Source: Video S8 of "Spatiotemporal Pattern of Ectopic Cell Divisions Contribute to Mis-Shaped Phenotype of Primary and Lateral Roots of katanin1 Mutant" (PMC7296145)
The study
The authors use light-sheet fluorescence microscopy to film living, growing Arabidopsis thaliana roots, and compare wild type (Col-0) with mutants lacking normal KATANIN1, the catalytic subunit of a microtubule-severing complex. They ask what this protein does in root cell division and tissue patterning.

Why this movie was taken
It shows the primary root tip of a ktn1-2 seedling (T-DNA null mutant) and is the counterpart of a Col-0 movie. Green is GFP-TUA6, a tubulin fusion driven by the 35S promoter that marks microtubules, including those of dividing cells. Single panel, with the root apex pointing down. According to the methods, movies are maximum intensity projections of z-stacks taken every 5 min; the caption gives a period of 3 h 15 min. The movie was stabilized to the y-axis to compensate for growth, so black areas at the top are probably outside the recorded field. No clock or scale bar is visible in the frames supplied.

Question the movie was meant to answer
Where and when do cells divide in the growing root tip of this mutant, and how are those divisions arranged in space and time?

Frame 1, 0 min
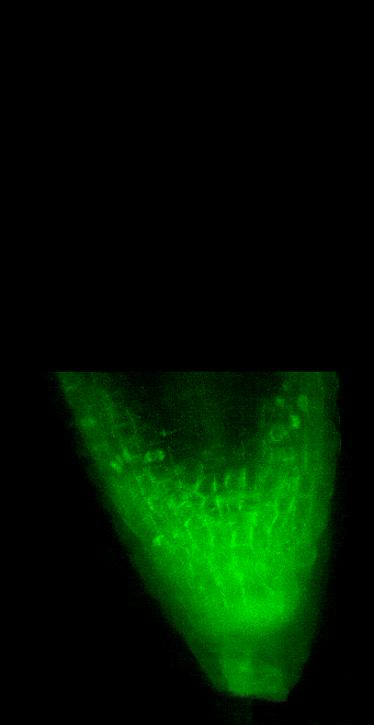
The growing tip of this ktn1-2 root comprises a cap over a meristem, whose cells divide and feed files of daughters shootward to elongate. GFP-TUA6 labels tubulin in all these cells, so it reports the microtubule arrays each cell rebuilds through its cycle: cortical array, preprophase band marking the future division site, spindle, then the phragmoplast that builds the new wall. In wild-type plants, KATANIN1 severs microtubules at crossovers and nucleation sites, helping cortical arrays align and division arrays form and turn over. Known katanin mutants have disordered arrays and misoriented divisions; the movie asks where and when cells divide without it.

At the start, the meristem is already proliferating. Compact, tubulin-rich bodies stand out in scattered cells on both flanks, some of them paired. One right-flank cell instead shows a hollow tubulin ring about the size of a nucleus, probably perinuclear microtubules in prophase. The compact bodies are probably division-stage arrays, but one frame cannot separate preprophase, spindle and phragmoplast stages. Most other cells show only outlines, consistent with interphase cortical microtubules. The tip is broad and blunt, with strong diffuse signal toward the cap, where projection stacks many cells. The dim core further shootward probably reflects poor optical access to inner tissue, so absence of arrays there does not mean absence of division.

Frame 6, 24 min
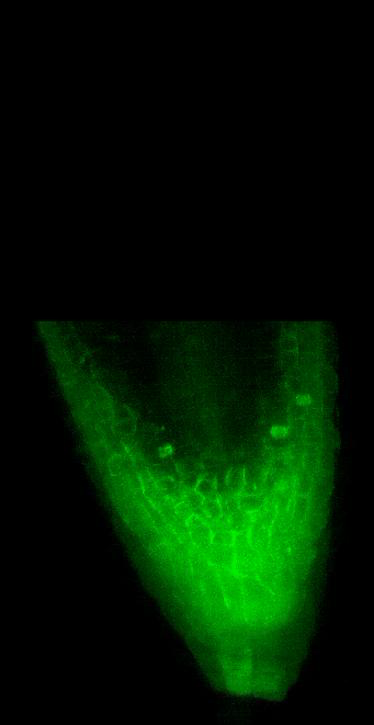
Two meristem cells on the right flank pass from mitosis into cytokinesis, so their arrays can now be staged. The shootward cell forms a narrow spindle along the root axis by 10 min. The cell nearer the tip, which began as a tubulin ring at 0 min, condenses by 5 min and holds a spindle tilted about 20° at 15 min. Each array then shortens along its spindle axis and widens across it, becoming a phragmoplast by 20–24 min. The spindle has probably been replaced by two opposed microtubule sets guiding vesicles to a new cell plate. In the tilted cell the young phragmoplast still lies obliquely at 20 min but is transverse by 24 min. In ktn1-2 cotyledon cells, spindles rotate off the division plane and phragmoplasts rotate back to it (PMC5443160), so this may be the same correction, though one case proves little.

A neighbouring body fades within 10 min, probably a phragmoplast disassembling. On the left, the initial pair moves apart across the file between 0 and 10 min; its outer body is lost by 15 min while the inner one persists to 20 min. That fits the edges of an expanding phragmoplast whose plate reached one side wall first. At 24 min a compact two-part array sits where the inner body was; whether it belongs to another cell is unclear. Without KATANIN1, then, these cells can still switch arrays within minutes.

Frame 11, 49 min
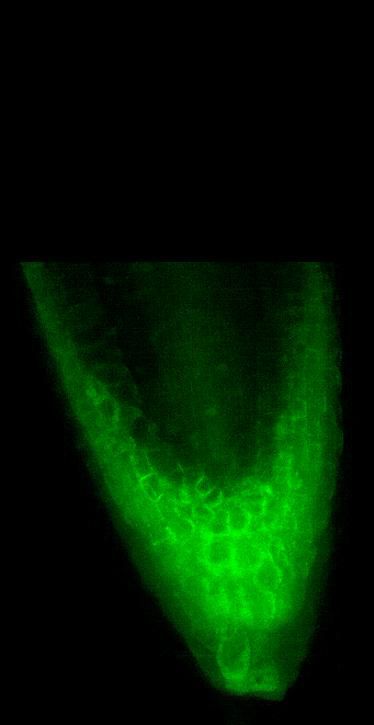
The right-flank cells complete cytokinesis while a fresh pair of neighbours divides closer to the tip. In the older pair, the shootward phragmoplast shrinks to a spot by 34 min and is gone by 39 min. The other broadens and dims in its middle at 29 min, as expected when microtubules clear behind the growing cell plate and persist at its edges. Its inner edge is lost first, by 34 min, and the outer remnant lasts until 44 min, so the plate probably reached one side wall first. The left array shrinks to a dim round body by 34 min and is gone by 39 min without opening into two edges, so its stage stays uncertain.

The new pair stands side by side at 29 min, and at 39 min both bodies are longer along the root than across it, as spindles would be. By 44 min the outer one has broadened, perhaps becoming a phragmoplast, while the inner one turns oblique; both fade by 49 min or soon after, and their plate orientations are unclear. The tip advances steadily throughout. Rounded cap-cell outlines sharpen, possibly because the imaging depth shifted, so they are not evidence of new walls.

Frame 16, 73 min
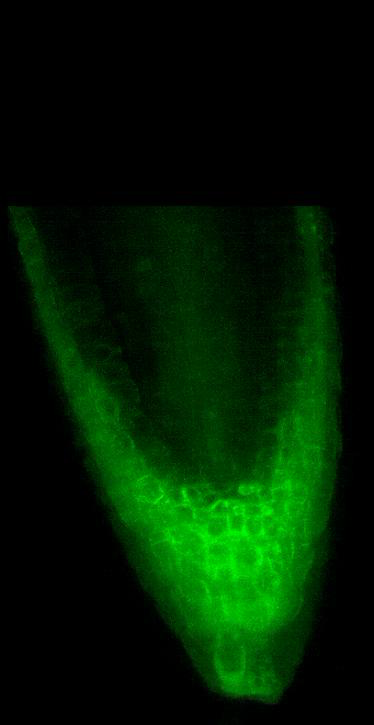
A cell just shootward of the cap, at the right inner edge of the bright distal zone, goes from mitosis into cytokinesis. Its tubulin gathers into a diffuse body at 54 min, elongates along the root axis by 63 min as expected of a spindle, then becomes compact and very bright at 68 min. By 73 min the array is wider across the axis, with a dimmer middle, which fits a phragmoplast expanding outward as its central microtubules clear. The plate would be nearly transverse. This repeats the earlier right-flank sequence at a similar pace, so spindle-to-phragmoplast conversion again takes about 10 min without KATANIN1.

Just tipward, two spots at the same level brighten at 68 min and weaken by 73 min. They could be two dividing cells or opposite edges of one band or phragmoplast. Further shootward on the right flank, short transverse bands appear around 58–68 min and then fade, probably further division arrays. The paired bright edges of a left-flank cell persist throughout, favouring cortical microtubules over a phragmoplast.

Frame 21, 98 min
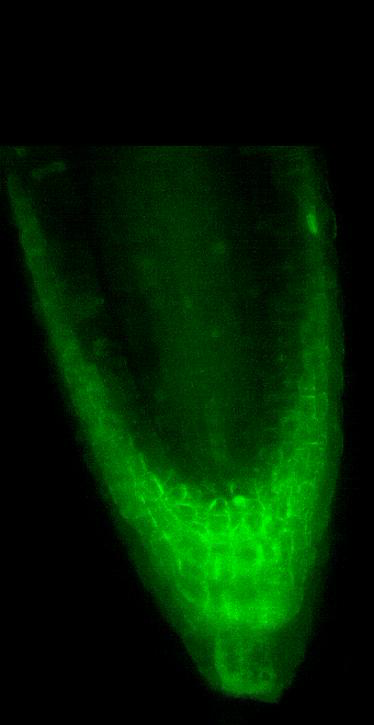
The cell just shootward of the cap finishes cytokinesis, supporting the earlier phragmoplast reading. Its array splits into two edge bodies by 78 min, as expected when microtubules clear behind the growing cell plate. The right edge is lost by 88 min, while the left lingers until about 93 min, so the plate probably reached one side wall before the other. Disassembly took about 20 min from the first phragmoplast, similar to the earlier one-sided cases.

As that array disappears, its tipward neighbour enters division, at the site of the inner of the two 68-min spots, which may therefore have been this cell's earlier array. Tubulin gathers there at 83 min, rounds up by 88 min, elongates obliquely at 93 min and is wider across the root by 98 min. This probably traces a tilted spindle giving way to an early phragmoplast.

Far shootward on the right flank, a spot brightens into a narrow body nearly parallel to the root axis by 93–98 min: perhaps a spindle, though a longitudinal phragmoplast remains possible. On the left flank, a body condenses at 83 min, is wider across the file at 88 min and disperses by 98 min, too briefly to stage. A transverse array enters the imaged field at upper left from 83 min and widens there, so its start was not recorded.

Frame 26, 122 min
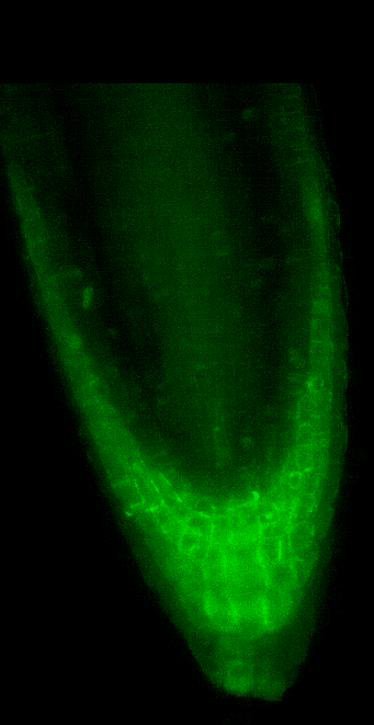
Several cells finish or advance cytokinesis while another enters mitosis, so division remains scattered rather than synchronous. The far-right body shortens by 102 min, becomes a squarish, possibly two-banded array at 107–112 min and fades by 122 min. This favours the spindle reading over a longitudinal phragmoplast. The array at upper left opens into two end spots by 107 min; its inner end is lost by 112 min and the outer by 117 min, as when a plate reaches the side walls one after the other.

Near the cap, the array after the tilted spindle spreads at 102 min and splits at 107 min. Its left edge disappears first, while a hooked right remnant persists at 122 min. One-sided finishes thus recur here, and wild-type phragmoplasts can also reach the parent wall asymmetrically (PMC5443160). Paired bodies on the adjacent right flank, inner then outer lost, may be another phragmoplast's edges.

On the left, a cell shows a tubulin ring at 107 min, probably perinuclear in prophase, then a compact body from 112 min, probably a spindle. It lengthens by 122 min but stays tilted some 25° from the direction of its flank, still without a clear phragmoplast. Just shootward and outward of it, a spot at 102 min spreads into a faint transverse band through 122 min, probably another cell in cytokinesis.

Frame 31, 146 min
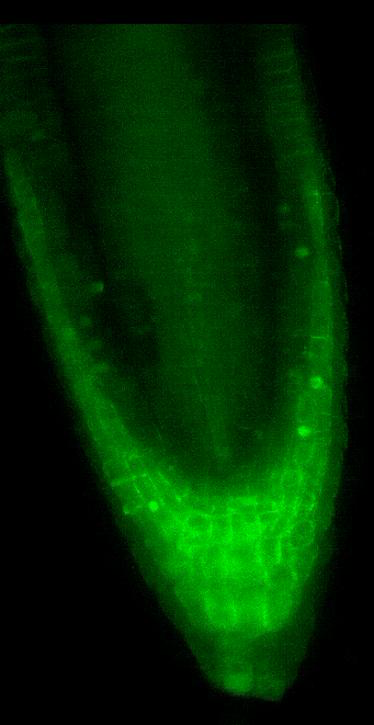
The left-flank cell completes the mitosis left open earlier, while at least four other cells build division arrays. Its tilted spindle becomes a short, wide array by 127 min, probably a phragmoplast, which opens into two bodies by 132 min and lies almost square across its file. Only its inner edge remains from 141 min. The array has thus turned roughly 20° from the plane its spindle predicted, as phragmoplasts do in ktn1-2 cotyledon cells (PMC5443160). The hooked remnant near the cap also disappears by 136 min.

Far shootward on the right flank, a cell shows a tubulin ring at 132 min, probably perinuclear, that condenses by 136 min, elongates as a probable spindle at 141 min and is shorter and wider by 146 min, perhaps already entering cytokinesis. Nearer the tip, another cell holds a narrow axial body at 132–141 min, probably a spindle, which then becomes rounder. Its inner, shootward neighbour also has an axial body at 132 min that is wide by 136 min and split at 141 min, a probable transverse division deeper in the tissue. Its tipward neighbour brightens abruptly at 141 min, and a left-flank cell beside the cap gathers tubulin from 136 min; their stages remain uncertain. Divisions thus overlap on both flanks at different stages, without tissue-wide synchrony.

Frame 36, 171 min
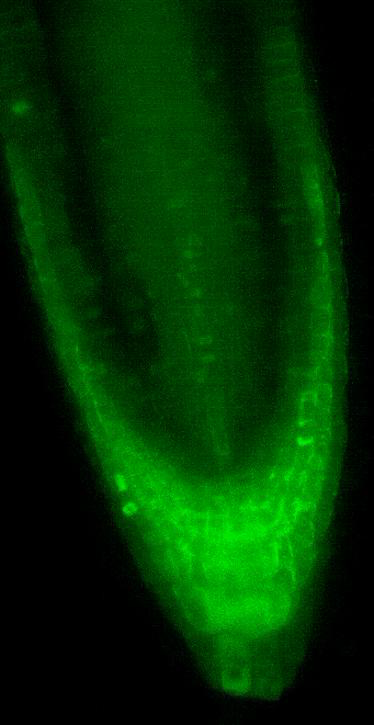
Cytokinesis now runs in several cells, and one array shows a plate that is not transverse. On the right flank, the cell that brightened at 141 min rounds out at 156 min and opens into a ring by 161 min. The ring then loses its sides, leaving shootward and tipward arcs that move about half as far apart again by 171 min, with the shootward one fading. That fits an expanding phragmoplast seen face-on, with its plate probably longitudinal. A flank cell near the cap in the companion Col-0 movie forms the same kind of ring, opening unevenly into arcs, so such a plate is not by itself an effect of KATANIN1 loss. The compact body just shootward disperses by 166 min. A cell beside the cap on the left flank shows a small ring only at 171 min, after an oblique spindle-like body at 156–161 min; its plane is unclear.

That cell's inner neighbour, compact at 146 min, broadens obliquely by 161 min and fades by 171 min, while a narrow, probable spindle appears just shootward. The far-right body widens at 151 min and splits by 156 min; its inner edge fades first and a spot remains at the outer edge to 171 min. At upper left, another cell gathers tubulin from 156 min, probably entering mitosis. In the central cylinder, a file of small bodies appears, several compact at 166 min and some wider across the root by 171 min, so inner cells are probably dividing too.

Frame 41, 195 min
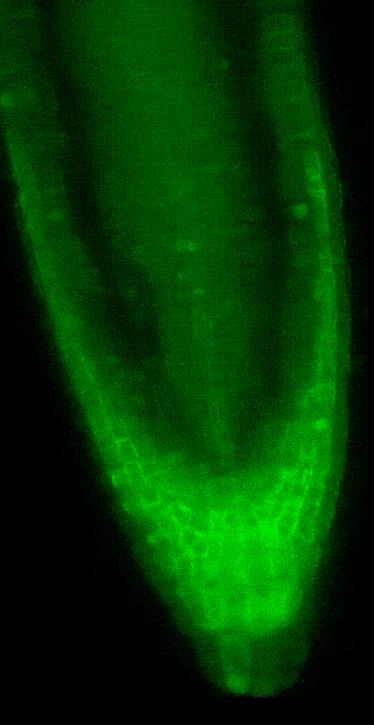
Cytokinesis finishes in the cells staged earlier while others begin dividing, so proliferation continues to the end of the recording without KATANIN1. Beside the cap on the left flank, the narrow spindle shortens by 176 min, becomes a squarish, probable phragmoplast at 180 min, and broadens and dims by 185 min, leaving an outer edge remnant to 195 min. Its tipward neighbour's ring stretches obliquely across the cell from 176 min and fades by about 190 min, supporting an expanding phragmoplast whose plate is probably oblique or transverse rather than longitudinal. On the right flank, the shootward arc is nearly gone by 176 min and the tipward one by 180 min, another uneven finish. The upper-left array also widens and disperses, with one outer spot left at 195 min, so it had reached cytokinesis.

Far shootward on the right, a cell shows a probable perinuclear ring at 185 min that condenses by 190–195 min, suggesting entry into mitosis. Nearer the tip, a left-flank body appears at 185 min and widens by 190 min, and a right-flank body brightens by 195 min; neither can be staged securely. In the central cylinder, some small bodies have become transverse bands by 180 min, as expected of cytokinesis, and most then fade. Divisions stay scattered and asynchronous.

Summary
The ktn1-2 root tip keeps growing through asynchronous divisions that feed cells into its files. GFP-TUA6 shows individual cells rebuilding their microtubules: tubulin gathers, sometimes in a probable perinuclear ring (0, 107, 132, 185 min), forms a spindle, then a phragmoplast that widens, clears in its middle and disassembles at its edges. Two right-flank cells did this between about 0 and 44 min, a cell next to the cap between 54 and 93 min, its tipward neighbour from 83 to 136 min, a left-flank cell from 107 to 156 min, and a far-right cell from 132 to 171 min. Spindle-to-phragmoplast conversion took roughly 10 min, and clearance about 20 min or more. Most plates appeared nearly transverse; one ring-shaped array (161–176 min) suggests a longitudinal plate. New arrays were still forming at 195 min, as the root advanced steadily. These cells can therefore switch arrays and complete cytokinesis without KATANIN1. In ktn1-2 petiole cells, mitosis is slightly and phragmoplast expansion clearly delayed (PMC5443160); frames 5 min apart and a few cells cannot test that here.

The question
The movie answers this partly. Divisions occur on both meristem flanks, from just shootward of the cap to far up the root, throughout the recording; small bodies widening into bands in the central cylinder (151–180 min) suggest inner divisions too. Neighbours sometimes divide close together in time (10–24, 29–49 min), but the tissue is not synchronized. The 10–24, 54–93 and 127–141 min frames best show probable transverse divisions, and 156–176 min a probable exception. Rates cannot be mapped fairly: inner tissue is dim, the imaged length of root increases as the tip grows, and projection hides depth and cell type. The companion Col-0 movie also shows scattered divisions, a tilted spindle, a face-on ring and uneven finishes, so none of these alone marks the mutant. The Col-0 root lengthens about twice as fast in the frame, if both movies share a scale.

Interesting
1. Phragmoplasts often finish on one side first (10–20, 34–44, 88–93, 112–136, 141–156 min). Plates may reach side walls unevenly, through off-centre or tilted arrays. Unilateral cell-plate growth is reported in root cells of the katanin mutant fra2 (PMC7866812), but Col-0 phragmoplasts can attach asymmetrically too (PMC5443160). Confidence is moderate to high for the pattern, low for a KATANIN1 role. Test: measure edge lifetimes in 3D with a plate marker, in Col-0, ktn1-2 and complemented lines.

2. Tilted spindles preceded nearly transverse phragmoplasts (10–24, 112–132 min), whose planes had turned roughly 20°. The phragmoplast may rotate until one edge is caught at the division site, as described in ktn1-2 cotyledon cells (PMC5443160). Confidence is moderate: the mechanism is known, but there are few cases and projection distorts angles. Test: track preprophase band, spindle and plate angles in each cell, with a division-site marker such as POK1 or TAN1.

3. A ring-shaped array on the right flank (161–176 min) expanded and lost its sides before its ends, probably a face-on phragmoplast building a longitudinal plate. It may be misplaced or a normal formative division; a flank cell in the Col-0 movie does the same over about 20 min. Confidence is moderate for the orientation, low for any link to the mutation. Test: reslice the original stacks with a membrane marker, identify the cell types and count such plates in both genotypes.

